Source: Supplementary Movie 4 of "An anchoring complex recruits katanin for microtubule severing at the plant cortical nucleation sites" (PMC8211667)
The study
The authors film cortical microtubules in living Arabidopsis thaliana cells and study two proteins, Msd1 (two gene copies, Msd1a and Msd1b) and Wdr8. In these cells new (daughter) microtubules mostly start from the sides of existing (mother) microtubules. The authors compare wild-type and mutant plants.

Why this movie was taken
It is the mutant counterpart of a wild-type movie of Wdr8-GFP. It shows the cortex of an interphase pavement cell of a cotyledon in an msd1a msd1b double mutant. Magenta is Wdr8-GFP, expressed from its native promoter; green is mCherry-TUB6 (a tubulin), which labels microtubules. Single merged panel, confocal, one image every 2 s; the printed clock runs from -10 s to 128 s, with zero set by the authors at an event they chose. Scale bar 2 µm. Arrowheads and triangles are the authors' overlays: arrowheads mark the site where Wdr8-GFP was assessed, triangles mark daughter microtubule ends (yellow, plus end; white, minus end).

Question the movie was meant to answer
In a cell mutant for both Msd1 genes, how is Wdr8-GFP distributed relative to the microtubules and to a site of microtubule nucleation over time?

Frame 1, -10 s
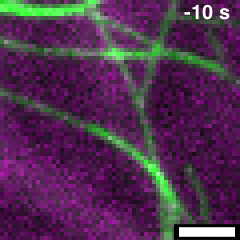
The cortex of this pavement cell carries a sparse microtubule array that is built without a centrosome. In plant cells generally, γ-tubulin ring complexes, many brought by augmin, dock on the side of a mother microtubule and start a daughter there, either as a branch or parallel to the mother. The daughter's plus end grows away, while its minus end stays capped at the origin until katanin cuts it free or it detaches. In yeast and animal cells, relatives of Msd1 and Wdr8 work as a complex at microtubule minus ends and help anchor them. With both Msd1 genes mutated, this cell tests whether Wdr8 can find a nucleation site without its partner.

Ten seconds before the authors' zero, mCherry-TUB6 shows single microtubules crossing and merging. The stronger tubulin signal along the curved tracks probably marks overlap or bundling, although one frame cannot give polarity or growth. Wdr8-GFP is mostly a grainy, diffuse pool between the microtubules, uneven across the cortex and probably cytosolic. A few pixels on the lattice carry both signals, but at this noise level they are not convincing foci. No daughter or nucleation site is marked yet, so this frame serves as the baseline.

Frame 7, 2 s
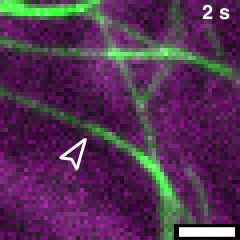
Just after the authors' zero, which they set at the start of nucleation, a stretch of the curved mother microtubule has been marked as the site to follow, but no daughter is resolved there yet and Wdr8-GFP has not gathered into a focus. Its signal at the site stays within the grain of the surrounding pool. A nucleation complex is probably already docked, but γ-tubulin is unlabelled, and a daughter a few seconds old would be too short to separate from its mother. In the companion wild-type recording, a Wdr8-GFP focus sits on the mother before the daughter can be seen. Its absence here therefore fits a need for Msd1 in recruitment, but it is too early to conclude that.

The site lies near a step in mCherry-TUB6 signal that has held still since -10 s, possibly a stable end of an overlapping microtubule.

Elsewhere, two microtubules form a fork: an oblique one that runs from the thick bundle to the mother, and a steep one whose end rests against it. The steep microtubule bows sideways by roughly half a micrometre from 0 s and its crossing on the second upper track shifts, so it is probably loosely attached to the cortex. The stronger tubulin segment beyond this crossing lengthens slightly, perhaps by polymer growth along a neighbour.

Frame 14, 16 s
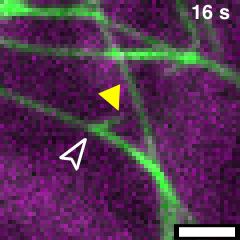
A daughter microtubule has now started on the side of the mother and is growing away as a branch. The authors mark its plus end from 6 s, it separates clearly from the mother by about 12 s, and by 16 s it is roughly 1 µm long at about 45-50°, near the 40° or so typical of branched nucleation in plants (PMC10095862). Its base stays at the arrowhead, so its minus end is probably still held by a γ-tubulin complex. Wdr8-GFP does not gather there as the branch emerges; any signal remains within the grainy pool. Nucleation therefore goes ahead without both Msd1 proteins or a detectable Wdr8 focus, although a few molecules could be missed.

Other polymers are being lost. Strong tubulin signal in the thick bundle retreats by about 2 µm, consistent with one member depolymerising. A separate short microtubule, beside the mother's lower fork, disappears by about 6-8 s. Between 10 and 16 s the steep microtubule comes off the oblique one: its lower arm shortens to a piece of less than 1 µm while its crossing on the second upper track shifts by about 1 µm. It probably shrank and swung, as expected if poorly anchored. The oblique microtubule stays in place.

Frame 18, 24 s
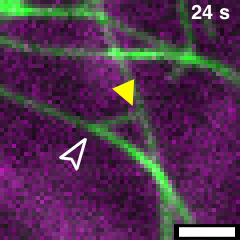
The daughter microtubule keeps growing steadily from its plus end: the tip advances about 0.5 µm in 8 s, close to 4 µm/min, within the usual range for plant cortical microtubules. Losing both Msd1 proteins therefore does not visibly hinder elongation of this polymer. By 22-24 s the tip reaches the oblique microtubule at a steep angle. In plant cells such encounters usually end in crossing over or catastrophe rather than bundling, but neither outcome is visible yet.

The base stays at the arrowhead, so the daughter has not been released. Wdr8-GFP still forms no focus there that stands out from the diffuse pool, even though the minus end has now been in place for nearly 20 s. This strengthens the case that Wdr8 needs Msd1 to accumulate, but one site cannot prove it.

Farther along the mother, where the tracks fork, mCherry-TUB6 strengthens along one arm from about 22 s, possibly as another polymer grows along it.

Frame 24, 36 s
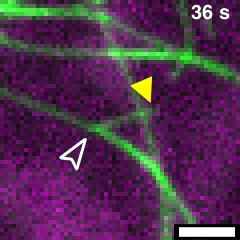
The daughter microtubule has probably begun to cross over the oblique microtubule rather than shrinking on contact. The authors' plus-end marker advances another 0.6-0.7 µm in 12 s, about 3.3 µm/min, with no jump backwards, and by 34-36 s a faint trace of mCherry-TUB6 appears just beyond the junction. Tubulin signal at the junction itself is somewhat stronger, as expected where two polymers overlap. That trace is close to noise, so slow progress at the crossing or a brief pause remains possible.

The minus end stays at the arrowhead about 30 s after the branch was first marked, so neither severing nor detachment has occurred. Its persistence without a detectable Wdr8-GFP focus suggests that other factors, probably the γ-tubulin complex itself, suffice for attachment over this time. Wdr8 remains a diffuse pool with no lasting enrichment at the site.

In the thick bundle, the strong tubulin signal that had retreated now extends again by roughly 0.7 µm, consistent with rescue of the shrinking microtubule or growth of another along it.

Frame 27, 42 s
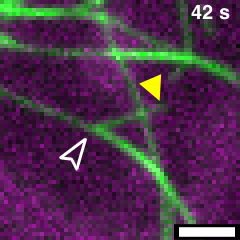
The daughter microtubule has now crossed the oblique microtubule. Between 38 and 42 s, the faint mCherry-TUB6 trace beyond the junction persists and reaches about 0.6 µm past it, resolving the earlier doubt. The tip keeps its original heading, and the authors' plus-end marker advances about 0.35 µm in 6 s, near 3.5 µm/min. The encounter therefore caused neither catastrophe nor an obvious pause. Crossing is a common outcome in this tissue: in Arabidopsis cotyledon and leaf cells, crossovers far outnumber encounter-induced catastrophes (PMC4715342).

The minus end remains at the arrowhead, and Wdr8-GFP still makes no lasting focus there. The diffuse pool does change, thinning on the mother's side away from the branch over these seconds. Moving cytoplasm probably explains this better than binding to the array, since no microtubule gains Wdr8 in exchange.

Stronger tubulin signal also advances about half a micrometre along the weaker stretch of the upper track, probably another polymer growing along it.

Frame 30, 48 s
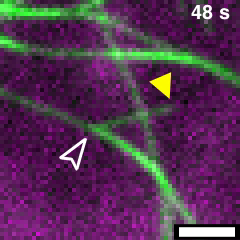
The daughter microtubule keeps growing past the crossing, so passing the oblique microtubule has cost it little. Its mCherry-TUB6 trace now reaches about 1 µm beyond the junction on the same heading, and the plus-end marker advances roughly 0.35 µm in 6 s, again near 3.5 µm/min. The minus end remains at the arrowhead, and Wdr8-GFP still shows no focus there above the diffuse pool. More than 40 s after the branch was first marked, attachment has outlasted any need for visible Wdr8 accumulation.

The steep microtubule that swung away earlier meanwhile collapses. Since about 16 s it had stood across the second upper track with only a short lower piece left, so its earlier shortening had paused for nearly half a minute. That piece fades first, by 44-46 s, then the arm above the track thins by 46 s and is gone by 48 s. This order suggests catastrophe and rapid shrinkage from the free lower end, at least 20 µm/min, although lifting out of focus could contribute. Growth and collapse side by side are normal dynamic instability, with the lost tubulin returning to the soluble pool.

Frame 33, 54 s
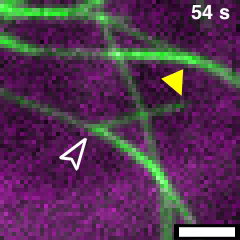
The daughter microtubule is still in sustained growth, about 3.3 µm long and roughly 1.5 µm past the oblique microtubule. Its mCherry-TUB6 trace and the authors' plus-end marker advance by about 0.45 µm in 6 s, near 4.5 µm/min. That is slightly faster than the last intervals but within the error of placing so faint a tip, so it is best read as steady elongation. Its straight heading suggests that the new stretch is held along the cortex, unlike the steep microtubule that swung and was lost.

The base has not left the arrowhead, so all the added length comes from the plus end. Wdr8-GFP still gains no focus there, and its broad unevenness shifts between frames without following any microtubule, as expected of a cytosolic pool.

Stronger tubulin signal advances another 0.3-0.5 µm along the thick bundle and the second upper track, supporting earlier readings of regrowth and of a polymer growing along a neighbour. The mother too has gained signal about 1-1.5 µm from the branch, as if another polymer is extending along it toward the site. Assembly in this mutant cortex is therefore not confined to the tracked daughter.

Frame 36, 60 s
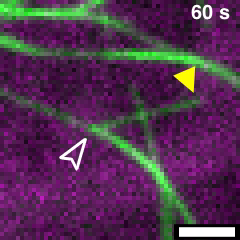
The oblique microtubule that the daughter crossed is now being lost from its far end. It is intact at 56 s, but by 58 s its stretch beyond the second upper track has thinned, and by 60 s its end lies only about 1 µm from the daughter. The crossing on that track also loses the extra mCherry-TUB6 signal of two overlapping polymers. Roughly 2.5 µm disappears in about 4 s, fast enough for catastrophe at a plus end. A faint remnant between the upper tracks means that severing at the crossing, a known katanin activity in plants, cannot be excluded.

The daughter is unaffected: its plus end advances about 0.45 µm in 6 s, near 4.5 µm/min, and it approaches 4 µm in length. Its base stays at the arrowhead, where Wdr8-GFP still forms no lasting focus. The thick bundle's strong tubulin signal extends by another 0.6 µm or so, supporting continued regrowth there.

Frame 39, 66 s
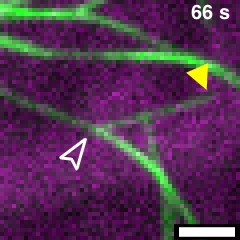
The oblique microtubule shrinks back to the daughter that had crossed it, then stalls there. Its last stretch beyond the daughter, about 1 µm at 60 s, is down to a short stub at 62 s and gone by 64 s, so shrinkage was already slowing. The lower arm still joins the daughter at full strength at 66 s. Rapid loss followed by about 2 s without retreat suggests a brief pause in depolymerisation. The crossing may help, perhaps through a lattice-stabilising protein such as CLASP, but at one image every 2 s arrest there could also be chance. Progressive loss toward the daughter fits shrinkage from the far end, though it does not exclude an initial cut.

The daughter keeps elongating: its plus-end marker advances about 0.45 µm in 6 s, near 4.5 µm/min, bringing the tip within roughly 1 µm of the second upper track. Its base remains at the arrowhead. Wdr8-GFP rises diffusely around the branch, without forming a focus, so this probably reflects cytoplasmic redistribution rather than recruitment. Stronger tubulin signal also advances along the thick bundle and the second upper track, consistent with continued assembly.

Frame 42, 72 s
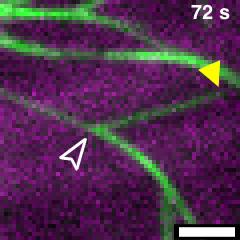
The oblique microtubule's pause at the daughter is over. Its lower arm has lost about half its signal at 68 s and is gone by 70 s, so about 1.4 µm disappears in no more than 4 s. Resumed rapid shrinkage is likeliest, although the arm dims along its whole length at 68 s, so lifting out of the focal plane could contribute. The crossing therefore held up depolymerisation only briefly, and any stabilisation there was weak or coincidental.

The loss now carries on along the mother. From about 70 s, mCherry-TUB6 begins to fall along the stronger stretch between the branch and the fork, where the oblique microtubule had merged with it, as if overlapping polymer there is depolymerising too.

The daughter keeps its straight course after its neighbour is lost, so it did not depend on that crossing for support. Its plus end advances about 0.45 µm in 6 s, near 4.5 µm/min, bringing it to roughly 4.5 µm long and within 1 µm of the second upper track, which it has not yet reached.

The minus end remains at the arrowhead, with no detachment. Wdr8-GFP again forms no focus there; its diffuse signal falls around the outer part of the daughter, even as that microtubule lengthens, which argues against the 66 s rise having been recruitment.

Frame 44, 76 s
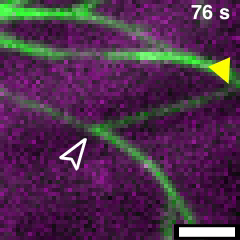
The mother microtubule is losing overlapping polymer while the daughter grows on undisturbed. Between 72 and 76 s the stronger stretch from about 1 µm beyond the branch to the fork drops by about a quarter, continuing the fall that followed the oblique microtubule's loss. The part nearest the branch dims first, so rapid shrinkage toward the fork is likely. The mother itself stays continuous, and signal right at the branch changes little, so the nucleation site keeps its support.

The daughter is now reaching the second upper track, the second obstacle on its path. Its mCherry-TUB6 trace nearly meets that track by 76 s, at roughly 50-60°, with the polymer about 5 µm long. The plus-end marker advances about 0.4 µm in 4 s, near 5.5 µm/min, so growth has not slowed on approach. At this angle, plant microtubules usually cross over or undergo catastrophe rather than turn and bundle; the outcome is not yet visible.

The minus end stays at the arrowhead, 70 s after the branch was first marked, still without a Wdr8-GFP focus. The diffuse Wdr8 pool thins between the daughter and the upper track, again suggesting cytoplasmic movement. One or two pixels with both signals appear on the mother at 74-76 s, about 2.3 µm from the base, but they are near noise and away from the branch.

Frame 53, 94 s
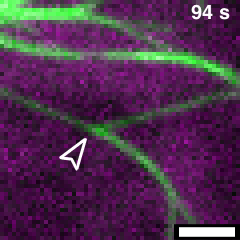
The daughter microtubule has grown out of the observed area, so its encounter with the second upper track cannot be resolved. Its plus-end marker reaches the edge by 80 s and is then gone, but about 5 µm of lattice remains through 94 s. It has therefore not shrunk back into view. From about 86-88 s its outermost stretch bends toward the track's heading, possibly a deflection on contact or the start of alignment, though the junction lies too near the edge to tell.

The minus end is still at the arrowhead nearly 90 s after the branch appeared, without a Wdr8-GFP focus. At 90-92 s Wdr8 on the daughter's outer half slightly exceeds its surroundings. This is gone by 94 s, so it could be weak lattice association or noise, not minus-end recruitment.

Tubulin signal strengthens in the thick bundle and advances along the second upper track, consistent with added polymer. The mother's stronger stretch reaches a new, lower level by about 80 s, and one arm of its fork then weakens, so the wave of depolymerisation has run past the fork.

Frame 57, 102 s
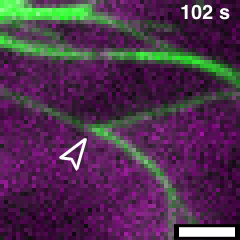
Wdr8-GFP now forms a small spot on the second upper track, about 2.6 µm from the branch, the first lasting concentration seen in this cell. It appears at 96 s and stays at one place through 102 s. It lies where the oblique microtubule used to cross, at the stationary end of the track's stronger tubulin segment, which could be an anchored microtubule end. It may therefore be a few Wdr8 molecules at a minus end or on the lattice, but it is faint and no daughter arises there.

The rest of the pool shifts across the cortex without settling on the microtubules, as expected if Wdr8 is mostly cytosolic in this mutant. From 94 to 102 s its signal falls between the daughter and the second upper track and rises on both sides of the mother's fork, probably as cytoplasm moves through the focal plane. Overlap along the daughter at 98 s does not exceed this passing background.

The daughter's base stays at the arrowhead about 96 s after the branch was marked, with no Wdr8-GFP focus, so visible enrichment is still not needed for attachment.

Between the two upper tracks, a faint microtubule extends by roughly 1 µm to reach the second track, either growing or coming into focus. The gap in stronger mCherry-TUB6 signal along that track narrows, consistent with continued growth along a neighbour.

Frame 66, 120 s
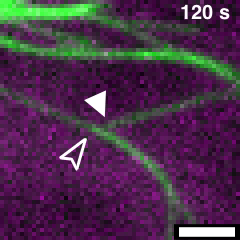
The daughter microtubule is now coming free of its nucleation site. Its base stays joined to the mother through 116 s; the authors mark a minus end at 118 s, about 112 s after the branch was first marked, and by 120 s that end has moved a further 0.2 µm or so and a small gap is opening. mCherry-TUB6 signal at the junction also weakens, as expected when overlapping polymer leaves. In wild-type plants katanin cuts the daughter free, but its recruitment to nucleation sites requires Msd1-Wdr8, and without the complex minus ends dissociate without katanin (PMC10095862). Spontaneous detachment is therefore the likelier route here, although neither katanin nor γ-tubulin is labelled. Shrinkage from the freed minus end probably explains the movement. In the companion wild-type recording the daughter is free about 74 s after it is first marked, and about 50 s in a wdr8 mutant, so this release is late, but single events cannot show a delay.

Wdr8-GFP overlaps a few junction pixels at 108 s but does not persist, so no lasting focus precedes release. The faint spot on the second upper track stays in place, and by about 112 s the polymer advancing along that track has grown up to it.

Near the thick bundle, a faint microtubule extends by roughly 1 µm, while tubulin signal builds between the upper tracks, consistent with assembly.

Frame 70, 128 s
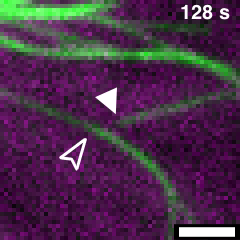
The daughter microtubule is now clearly separate from its mother, which confirms the release. Its marked minus end retreats about 0.35 µm from 120 to 124 s, near 5 µm/min, then barely moves through 128 s, opening a gap of roughly half a micrometre. This looks like a brief bout of minus-end shrinkage followed by a pause, though sliding of the whole polymer cannot be excluded without marks on its lattice. The freed end in the companion wild-type recording also retreats quickly and then stops, so the behaviour is not peculiar to the mutant. Cortical microtubules in plants move by such hybrid treadmilling, with the plus end growing (PMC10095862); here the plus end is out of view. The mother stays continuous.

Wdr8-GFP gathers neither at the old site nor on the freed end; its diffuse pool rises between the daughter and the second upper track. The spot on that track, present since 96 s, is still there at 128 s and is now covered by continuous polymer. Stable Wdr8 association is thus not wholly lost in this cell, but the spot is much weaker than the focus at the wild-type site. Across the movie, nucleation, growth and release all proceed without detectable Wdr8 at the followed site, consistent with Wdr8 needing Msd1 to localise there.

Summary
Plant cortical microtubules are organised without a centrosome: daughters start on the sides of mothers, grow at their plus ends, and are later released from their origin. In this msd1a msd1b pavement cell, a branch was marked from 6 s and was clearly separate from its mother by about 12 s. It grew at roughly 3-5.5 µm/min, crossed an oblique microtubule by 42 s, and neared another track at 76 s, about 5 µm long. Its plus end then left the observed area. Around it the array turned over: a loosely attached steep microtubule swung and was lost by 48 s, the oblique one shrank between about 58 and 70 s, and overlapping polymer on the mother was lost from 70 to 80 s. The daughter's base stayed attached until about 116 s; its minus end was marked free at 118 s and lay roughly half a micrometre from the mother at 128 s. Since katanin needs Msd1-Wdr8 to reach nucleation sites (PMC10095862), spontaneous detachment is the likelier release here. Nucleation, elongation and release all proceeded without visible Wdr8 at the site.

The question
Without either Msd1 protein, Wdr8-GFP is a diffuse, grainy pool, probably cytosolic, with no lasting focus at the nucleation site. The movie answers this clearly for one site. At the arrowhead, signal never exceeds that of control patches nearby, before the branch, during growth, around release or on the freed end. In the companion wild-type recording, a focus about three times above local background appears on the mother before the branch, stays through growth and is lost at release. One fainter spot does form in the mutant, on the second upper track from 96 to 128 s, so stable association is not wholly abolished, but it lies away from the site and no daughter arises there. Whether Wdr8 always needs Msd1 is answered only partly: that needs matched expression and more events. A few molecules could be missed.

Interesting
The branch arose beside a step in mother mCherry-TUB6 signal that was present from -10 s and was still there at 128 s, even after overlapping polymer farther along was lost. A stable microtubule end may sit there, perhaps at an earlier nucleation site that was reused. The position is fairly clear, the cause speculative. Labelled γ-tubulin complexes and an EB1 marker would show whether sites fire repeatedly.

The daughter stayed attached for about 112 s, against about 74 s in the wild-type recording and 50 s in a wdr8 one. Other work finds that Msd1-Wdr8 both tethers minus ends and recruits katanin (PMC10095862), so its loss could shorten or prolong attachment. Delay is uncertain from single events. Release times in wild type, msd1, wdr8 and katanin mutants, with labelled γ-tubulin complexes, would separate cutting from detachment.

The late Wdr8 spot sat at the stationary end of a stronger tubulin segment, where the oblique microtubule had crossed. Some Wdr8 might bind certain microtubule ends without Msd1. Confidence is low from one faint spot; mapping such spots against γ-tubulin complexes and microtubule ends in the mutant would test it.

